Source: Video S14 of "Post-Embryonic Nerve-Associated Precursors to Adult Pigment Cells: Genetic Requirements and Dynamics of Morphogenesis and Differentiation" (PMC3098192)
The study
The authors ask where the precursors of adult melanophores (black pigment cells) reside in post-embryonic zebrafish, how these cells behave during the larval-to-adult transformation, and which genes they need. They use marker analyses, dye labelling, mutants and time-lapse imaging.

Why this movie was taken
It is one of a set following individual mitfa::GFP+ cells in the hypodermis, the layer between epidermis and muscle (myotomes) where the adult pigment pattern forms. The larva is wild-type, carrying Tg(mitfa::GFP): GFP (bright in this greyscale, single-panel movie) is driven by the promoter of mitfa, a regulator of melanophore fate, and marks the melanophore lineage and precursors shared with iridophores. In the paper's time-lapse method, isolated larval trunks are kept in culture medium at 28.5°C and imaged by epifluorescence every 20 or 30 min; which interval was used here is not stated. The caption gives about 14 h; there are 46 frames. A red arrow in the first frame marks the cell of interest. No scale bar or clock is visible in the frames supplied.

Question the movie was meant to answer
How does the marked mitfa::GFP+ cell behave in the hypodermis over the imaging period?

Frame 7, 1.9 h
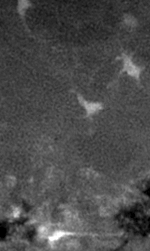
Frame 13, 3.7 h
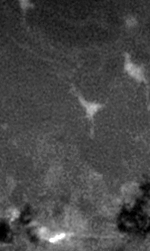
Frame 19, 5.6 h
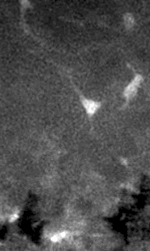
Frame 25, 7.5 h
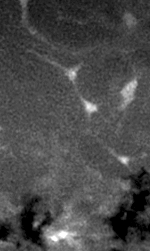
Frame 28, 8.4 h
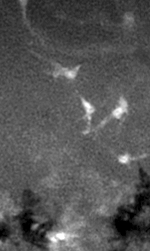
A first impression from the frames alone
A GFP+ cell appears in place and then sprouts processes. Seen: a faint spot at 4.0 to 4.4 h brightens for hours at one site, with no approach from the side, and has processes on opposite sides by 6.2 to 7.5 h. Established: other work places adult melanophore progenitors along peripheral nerves outside the skin. Inference: this may be a precursor arriving in the hypodermis from below, which is close to the study's main question. The alternative is a resident cell switching on mitfa::GFP, which would also be interesting. A single epifluorescence plane cannot separate the two.

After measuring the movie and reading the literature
Pigment-cell precursor surfaces in the skin mid-movie
While the movie follows another cell dividing, one small fluorescent pigment-cell precursor appears where none was detectable, brightens for hours and grows processes; it is probably surfacing from the muscle by a route the same paper already describes and counts, though its depth was not measured.

Adult zebrafish melanophores come from precursors that reside along nerves and enter the hypodermis during metamorphosis. Video S14 was made to show one precursor dividing; one other cell joins the scene. What brings it there is not tested: there is no depth stack or second label, and the only proxy available came out against a simple ascent.

Seen, in 1 cell of 1 movie: nothing cell-like at the site before about frame 10, a faint narrow spot in averages of frames 11-13, above all background boxes from frame 15, peak 151 by frame 25. None of 3 kymographs shows an inclined approach. Processes on two sides appear by frames 20-22. Flux rises about 15-fold by frame 30 while a static out-of-focus spot stays at 49-79, so focus alone is unlikely; melanin area and the marked cell do brighten or step at frames 15-20, so a modest imaging change is possible. Later frames are near saturation.

The first reader offered arrival from below or GFP onset in a resident cell. I lean to arrival from below, at about 65%. In S7 the authors mark three cells entering from the myotome; one stays within a few pixels and rises from 26 to 189, partly with a movie-wide brightening. Two of these three start as blurs that sharpen; the S14 cell starts narrow and widens. This may be a tip coming through first, as Fig. 7C shows at the horizontal myoseptum, or onset in place, about 20%. A faint blur would not have been recovered here, so the result does not exclude ascent. Lower GFP outside the hypodermis (S1 caption) would allow both together; that is inference.

The paper reports the class of event: about half of hypodermal mitfa::GFP+ cells arrived during imaging; 644 wild-type arrivals were classified, roughly 30-50% from within the myotomes; erbb3b mutants lack that class, and I saw none in 15 frames of one erbb3b movie. This cell is visible, unmarked, in Fig. 7F. Later papers review the same route and describe a melanized cell surfacing.

What is left as new is one unannotated cell with a sharp start. A lineage label with depth stacks would decide it. Interest is low.

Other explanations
(1) GFP-negative resident hypodermal cell switches on mitfa::GFP: about 20%, raised. For: sharp from first detection, stays in place, gradual flux rise. Against: starts smaller than a cell and grows; no known example in what I read; arrivals are common. Untested: no lineage label. (2) Unseen lateral arrival, e.g. from under the neighbouring melanophore: about 8%. For: faint streak to lower right at frame 17 and 3 px early drift up-left. Against: 0 of 3 kymographs show a track. (3) Fragment or process tip of the marked cell: about 4%. For: line joining them at frame 16. Against: it outlasts the marked cell's division and the daughters' departure and carries its own processes. (4) Focus or exposure change alone: about 3%. For: melanin area and marked-cell peak step up at frames 15-20. Against: spot precedes most of this and flux rises about 15-fold by frame 30 while the static out-of-focus spot stays at 49-79.

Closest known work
Nearest: PMC3098192 (source, opened): same reporter and same kind of appearance, annotated and counted as emergence from the myotome. Left as new: only that one unmarked cell in S14 / Fig. 7F behaves this way, with a sharp rather than blurred start. PMC3098193 (commentary, opened): labelled cells move from nerves to skin; a wholly neural origin is not proven. PMC3667786 (passages opened): a lightly melanized cell just beneath the myotome surface emerges in skin a day later; later stage, daily images. PMC6588384 (passages opened): reviews nerve-resident progenitors migrating to hypodermis. PMC6392274 (passages opened): ErbB-dependent pigment stem cells; no matching event in those passages. PMC10139689 (listed only, not opened).

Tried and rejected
Focus shift alone. Blur-to-sharp test: seen in 2 of 3 S7 cells, 0 of 1 in S14, so against simple ascent but weak because faint blur is undetectable here. Back-tracking in S7 jumped between neighbours for c1 and c2, so only fits around emergence are used. Fits before frame 10 lock onto noise; fits from frame 43 hit the position bound as the cell elongates. Size comparison with other cells at frame 37 (141 px vs 169-284 px) is near saturation and only rough.

